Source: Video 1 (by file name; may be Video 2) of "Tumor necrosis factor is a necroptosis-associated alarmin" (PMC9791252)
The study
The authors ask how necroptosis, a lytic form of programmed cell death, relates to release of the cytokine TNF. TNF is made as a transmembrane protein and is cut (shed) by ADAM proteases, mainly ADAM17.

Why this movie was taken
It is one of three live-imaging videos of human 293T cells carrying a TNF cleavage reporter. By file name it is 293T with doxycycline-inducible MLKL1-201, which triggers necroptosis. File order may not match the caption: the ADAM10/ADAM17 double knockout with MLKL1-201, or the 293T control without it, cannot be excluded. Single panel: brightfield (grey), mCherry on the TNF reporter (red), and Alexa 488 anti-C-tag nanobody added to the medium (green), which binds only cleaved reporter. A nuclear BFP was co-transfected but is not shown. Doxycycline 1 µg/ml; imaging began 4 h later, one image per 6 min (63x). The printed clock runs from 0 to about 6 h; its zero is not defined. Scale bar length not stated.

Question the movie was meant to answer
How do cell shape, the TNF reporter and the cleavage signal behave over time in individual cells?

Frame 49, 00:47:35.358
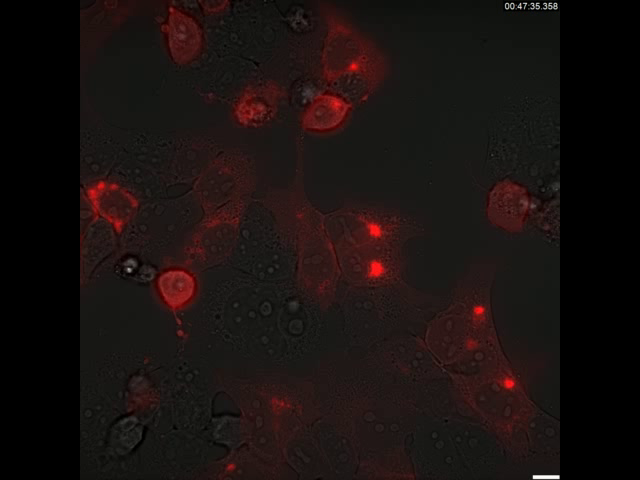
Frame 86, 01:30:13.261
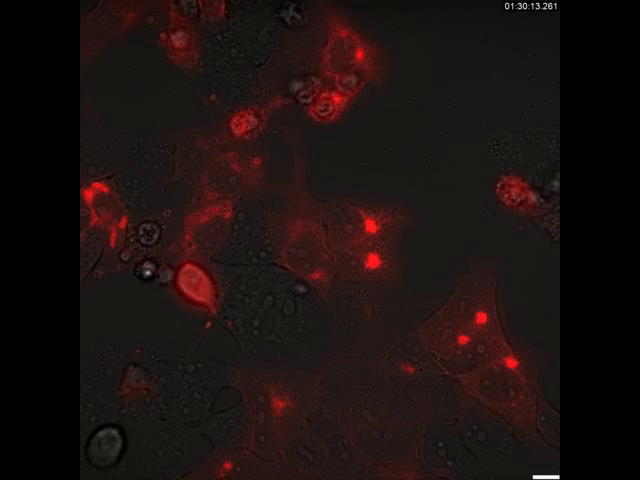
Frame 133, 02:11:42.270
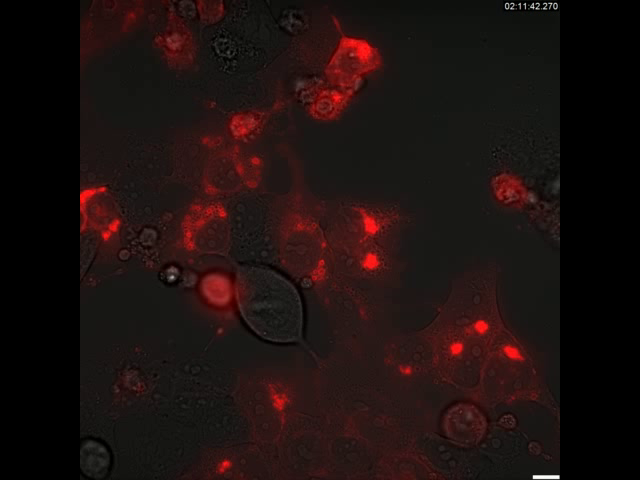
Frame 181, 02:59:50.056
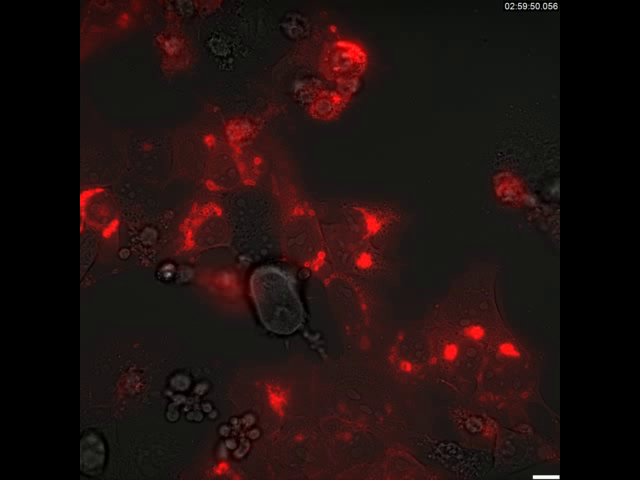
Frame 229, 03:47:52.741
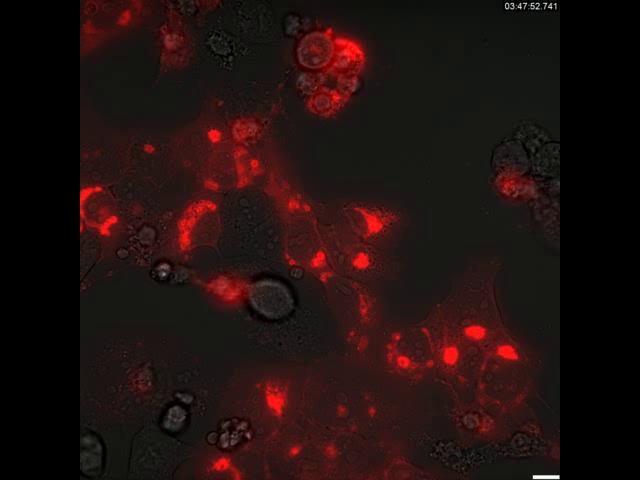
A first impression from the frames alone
Collapsed cells stay nanobody-negative for hours, which also tests their inside. The frames show reporter-rich bodies from about 0:30 onward with no detectable nanobody, including bodies kept in view for up to 5 h. If collapse means the membrane is open, a small nanobody should also reach internal membranes. The absence then means one of three things: no cleaved stump exists inside or outside (expected in the ADAM10/ADAM17 double knockout), the collapsed bodies do not admit the nanobody, or the signal is below the display threshold. Combined with the positive companion movies, this favours the knockout over the 293T wild-type label. It also leaves open whether granular collapse is true lysis.

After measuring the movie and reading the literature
Dying sheddase-knockout cells show no TNF cutting
Collapsed cells in this movie that are rich in the TNF reporter never gain the green signal that marks cut TNF; the movie is the knockout control lacking the cutting enzymes, so this is the result the authors already published, although the caption gives that video a different number.

Two things cannot be tested in this movie: whether the nanobody enters dead cells, and whether each collapsed body has truly burst. The first reader's idea that the dark bodies "test their inside" therefore fails as evidence. The cut end of the stump faces outside the cell or the lumen of an organelle, so an opened outer membrane need not expose internal stumps (inference), and without the cutting enzymes open and closed corpses should look equally dark.

What is seen is clear. Cells round up, collapse and keep the red TNF reporter, and 7 of 7 well-tracked reporter-positive bodies stay at background green; one is followed for about 5.5 hours. Six of them, checked against a local ring, differ by -1.6 to +0.8 grey levels, while the same disc on cells in the companion movies reads 122 to 234. A signal of two to three levels would have been found. Saturated debris dots show that the channel is displayed. At equal reporter brightness the final-frame green is 1.5 here, 54 in Video_2 and 166 in Video_3.

The reader's guess of genotype is right. The Figure 5A panel labelled ADAM10/ADAM17 knockout shows the same cells as this file at about 4:30 on the clock, on five landmarks matched by eye. The WT necroptotic column resembles Video_3. I could not place the control panel in the part of Video_2 that I viewed. The captions call the knockout video 2, so the served file numbers do not follow the caption; a reader taking Video_1.mp4 as necroptotic WT would draw the opposite conclusion.

The result is published in words, image and traces: abrogated signal, with five of five plotted knockout traces flat. The earlier reporter paper found almost complete loss in the same knockout. LDH release is not changed by the knockout, so the population does lyse.

Against the reading: in the ADAM-competent Video_3, a dim granular reporter body stayed green-poor from about 0:48 to 2:24, and another was green-poor by eye. A single dark corpse therefore does not reveal the genotype; the whole field and the figure match do. Some TNF also remains in knockout supernatant, about 50 against 350 ng/ml read from the graph.

Verdict: a real observation and an expected negative control, already in the source paper. The missing sheddase as cause rests on the authors' genotype. Whether other proteases cut TNF in burst knockout cells stays open.

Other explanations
1. ADAM-competent cells with 488 scaled down: about 1%. Against: saturated debris dots, figure match, flat published traces. For: raw 488 not available.
2. Collapsed bodies exclude the nanobody: about 2% as main cause. It cannot explain absence on the outer surface, since attached cells stain in both companions. As a statement about the interior it is untested; the epitope would be luminal in organelles, so an opened plasma membrane need not expose it (inference).
3. Collapse is not lysis: unlikely for the population (LDH), unresolved for each body; several bleb like apoptotic cells. Either way the darkness is the same in a knockout.
4. Signal below display threshold: anything above 2-3 grey levels, about 2% of the WT-MLKL disc reading, is excluded; fainter staining is not.
5. Cells dying before enough reporter has been cut: a plausible reason for the dim green-poor bodies in Video_3 (R-B 30-55), but not for main bodies with R-B up to 188 followed for hours.

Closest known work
Nearest: PMC9791252 (source, opened). Same movie, same result, lysis intact in knockout. Left over here: following single corpses for up to 5.5 h, and the file/caption mismatch; neither is new biology.
PMC7939438 (reporter paper, opened at passages): same reporter, nanobody and double knockout in HEK293T; almost complete loss of C-tag signal; live imaging across genotypes with equal mCherry. Differs: no MLKL-driven death in the passages read.
PMC9881343 (opened at one passage): MLKL necroptosis drives ADAM-mediated shedding, lowered by an ADAM10/17 inhibitor in tumours; different assay.
PMC5849186 (abstract only): ADAM17 hypomorph and necroptosis in gut; different question.

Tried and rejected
488 channel off or scaled to zero: rejected by saturated debris dots. Low red: rejected by matched-red comparison. Compression hiding signal: floor 2-3 levels.
Nanobody entry test in one ADAM-competent Video_3 cell: the core brightened (about 110 to 220) while summed green fell (285k to 176k); near saturation, with folding or thickening possible, so not usable.
A dark corpse as a genotype test: fails, because Video_3 also has green-poor collapsed bodies.
Matching the Fig. 5A control panel to the Video_2 crop: no clear match.

